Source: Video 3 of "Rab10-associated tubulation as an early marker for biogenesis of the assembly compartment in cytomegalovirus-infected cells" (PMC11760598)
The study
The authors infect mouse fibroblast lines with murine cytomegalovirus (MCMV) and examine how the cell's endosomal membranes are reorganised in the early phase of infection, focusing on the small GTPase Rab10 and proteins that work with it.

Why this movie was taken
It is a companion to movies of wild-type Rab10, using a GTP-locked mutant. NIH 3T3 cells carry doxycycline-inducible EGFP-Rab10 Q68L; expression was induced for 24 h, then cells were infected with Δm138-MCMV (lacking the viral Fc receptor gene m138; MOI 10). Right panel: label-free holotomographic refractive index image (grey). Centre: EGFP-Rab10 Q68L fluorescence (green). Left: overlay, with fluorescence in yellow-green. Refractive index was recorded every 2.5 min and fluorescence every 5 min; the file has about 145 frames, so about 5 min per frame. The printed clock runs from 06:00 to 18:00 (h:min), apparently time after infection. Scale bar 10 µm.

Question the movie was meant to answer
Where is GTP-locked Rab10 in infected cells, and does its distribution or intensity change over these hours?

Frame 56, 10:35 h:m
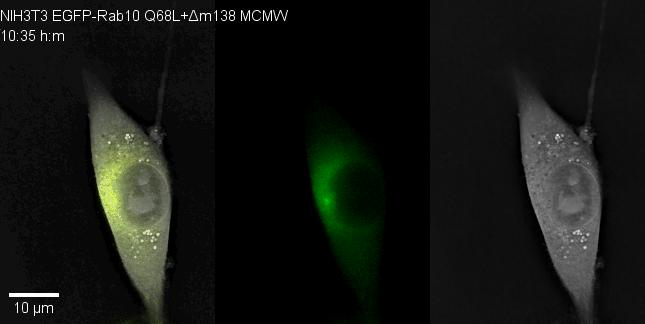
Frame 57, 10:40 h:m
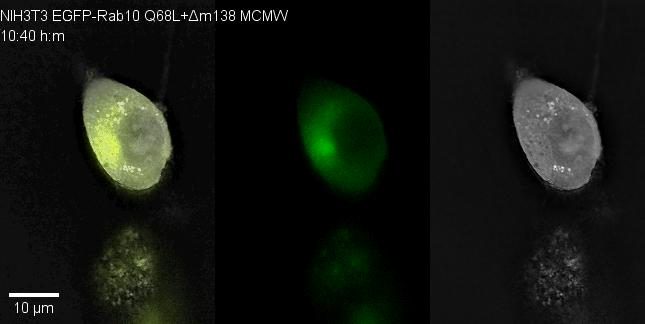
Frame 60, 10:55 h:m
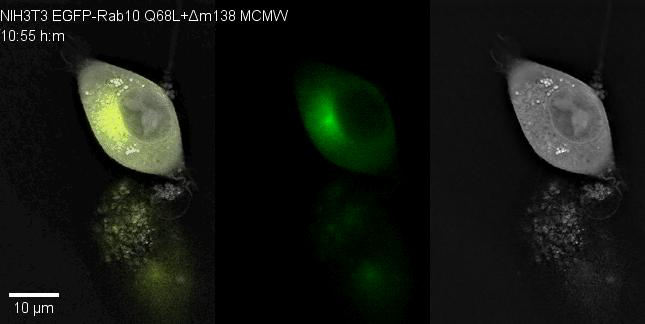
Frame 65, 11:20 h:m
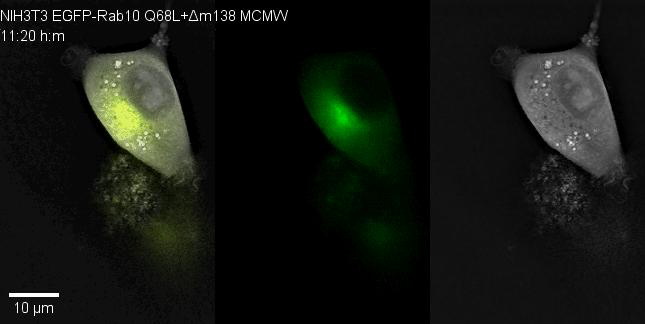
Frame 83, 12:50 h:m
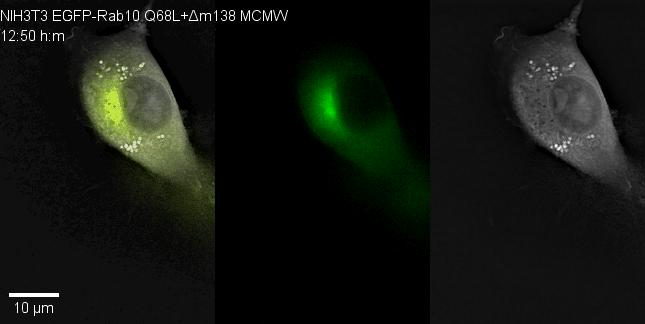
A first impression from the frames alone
Recoil may act as a ratchet: active Rab10 condenses after tension loss and does not disperse when the cell spreads again. Seen: the cell collapses in one step at 10:40, the cluster is a much stronger core by 10:55, and it stays concentrated through 12:50 although the cell has respread and thinned. The second recoil (15:55-16:00) is also followed by growth of the domain. Earlier notes record near-level total EGFP from 10:00 to 12:00, so extra expression does not easily explain the first step. Established: loss of adhesion or membrane tension promotes membrane internalisation, some of it to juxtanuclear recycling endosomes, and re-adhesion normally sends that membrane back. Inference: sudden release of plasma membrane could load the recycling compartment, and infection or blocked GTP hydrolysis could prevent its return, so that assembly of the viral pre-compartment advances in mechanical steps. The steady alternative is gradual accumulation merely made visible when the cell becomes compact; with two recoils in one cell this is a hypothesis only.

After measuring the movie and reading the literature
Rab10 cluster brightens when infected cell collapses
In one virus-infected cell, the Rab10 cluster beside the nucleus became brighter at the first of two sudden collapses and stayed brighter after the cell respread, but the pattern looks mostly like cell contents drawn inward by shape change, and the second collapse did not repeat the gain in the cluster's share.

The ratchet idea needs evidence that membrane entered the Rab10 compartment, that the effect repeats, and that mock cells do otherwise. None of these files has a surface label, a tension probe, a mock cell or a second Q68L cell, and the one repeat available went against it: the cluster's share of EGFP rose after 1 of 2 recoils and fell after the other.

What is seen is real for the first recoil. An infected fibroblast carrying GTP-locked Rab10 loses its trailing attachment at 10:40; its outline shrinks by about a third in one interval and recovers within an hour. The cluster core rises from 20.7 to 29 at once and to about 35, and is still 35 at 13:35, although refractive index around it has fallen below the earlier level. This is the largest core step in the record and ends 27% above the earlier trend.

'Condenses' does not hold. Total EGFP around the cluster jumps 41% in the same five minutes, so core share is 0.078 before and at the recoil and 0.074 one frame later. The false signal over the nucleus triples and is gone in 20 minutes, as expected for a thick rounded cell under epifluorescence. Share then recovers to 0.10, still below the 0.124 of two hours earlier. Within the perinuclear 12 um the core gains nothing (ratio 1.00); the perinuclear zone gains against the periphery, which fits tails being drawn in. At the second recoil EGFP rises 31% and integrated refractive index 26% together, with partial saturation.

Elsewhere, one contracting wild-type cell shows core and total rising nearly together (share +8%), and one cell that never recoils still triples its core. That removes the need for recoil, not the possibility that it adds.

I therefore favour shape change on top of the accumulation that the paper reports, at about 72%. Cause is inferred. The unexplained part is the plateau, about 65% more core and 31% more total after the cell thinned; signal lost outside the frame, out of focus or below the display floor cannot be recovered.

The paper does not discuss recoil; Fig. S4B does plot a cell that shrinks and respreads without losing Rab10 signal. The nearest mechanism paper, PMC6181995, shows faster uptake on tension loss, without Rab10 or retention. Retention in infected cells was not found in print, but it remains untested here.

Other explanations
A. Recoil ratchet: surface membrane loads the compartment and is retained (about 10%). For: lasting step, 15-20 min recovery of share, Video 2 +8%, known rise of endocytosis on tension loss. Against: 1 of 2 recoils only; no share step at the event; no gain in core/D30; share stays below its 08:15-08:45 level; no membrane marker.
B. Smooth accumulation alone (about 5%). For: Video 1 and paper plots. Against: abrupt step, 27% above the earlier trend, core flat or falling in frames 34-56.
C. Focus change alone (about 8%). For: blur at 57-59, sharpening after. Against: the 8-um-wide disk stays 70% up (D20 77 to 131).
D. Release from the hold of the dying neighbour, or another one-off change of this cell's state (about 3%). The neighbour becomes granular and leaves focus at the same frame; cannot be separated with one event.
E. Display rescaling or synthesis (about 2%). +41% in 5 min is too fast for synthesis; maxima vary from 112 to 255, so frames were not individually rescaled.

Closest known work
Nearest on the mechanism, opened in passages: PMC6181995. Same: sudden drop in tension or de-adhesion quickly raises (CLIC/GEEC) uptake. Different: no Rab10, virus or retention; uptake subsides in suspension. Left as new, untested: retention in a Rab10 compartment of infected cells.
Nearest on the object: PMC11760598 (source, opened). Same: gradual Rab10 accumulation, wild-type and Q68L. Different: no recoil.
PMC10787898 (opened, passages): de-adhesion transiently raises basal Rab5 and Rab4 endosomes; no Rab10, peripheral, transient.
PMC6127727 (opened, passages): detachment disperses fibroblast Golgi, re-adhesion restores it; cites endocytosed GM1 reaching recycling endosomes; uninfected, full suspension.
PMC8203412 (opened, passages): Rab10 tubules from unclosed macropinosomes move to the perinuclear region; macrophages, Rac1 switching.
PMC11445146 (opened, passages): SNX27/Retromer needed for Rab10 pre-AC accumulation; no mechanical trigger in passages read.
PMC11853475, PMC7516400: search results only.

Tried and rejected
First tracker lost the cluster at frame 57 (30-px limit); its cluster values there were replaced by checks. First tracking of Video 1 followed the scale bar, redone in a check. Domain area above 2x cytoplasm jumps at frames 62-72 because the footprint leaks into the dead neighbour; not used. Nucleus patch used only for frames 50-61. Frame-to-frame correlation of total EGFP with RI is 0.44, and 0.10 without the two recoils: RI is a rough thickness proxy, which weakens my RI argument. Video 1 core share falls from 0.20 to 0.03 as whole-cell signal grows, so share alone is not a reliable measure of accumulation. The number of searches in my first version was wrong; it was eight.

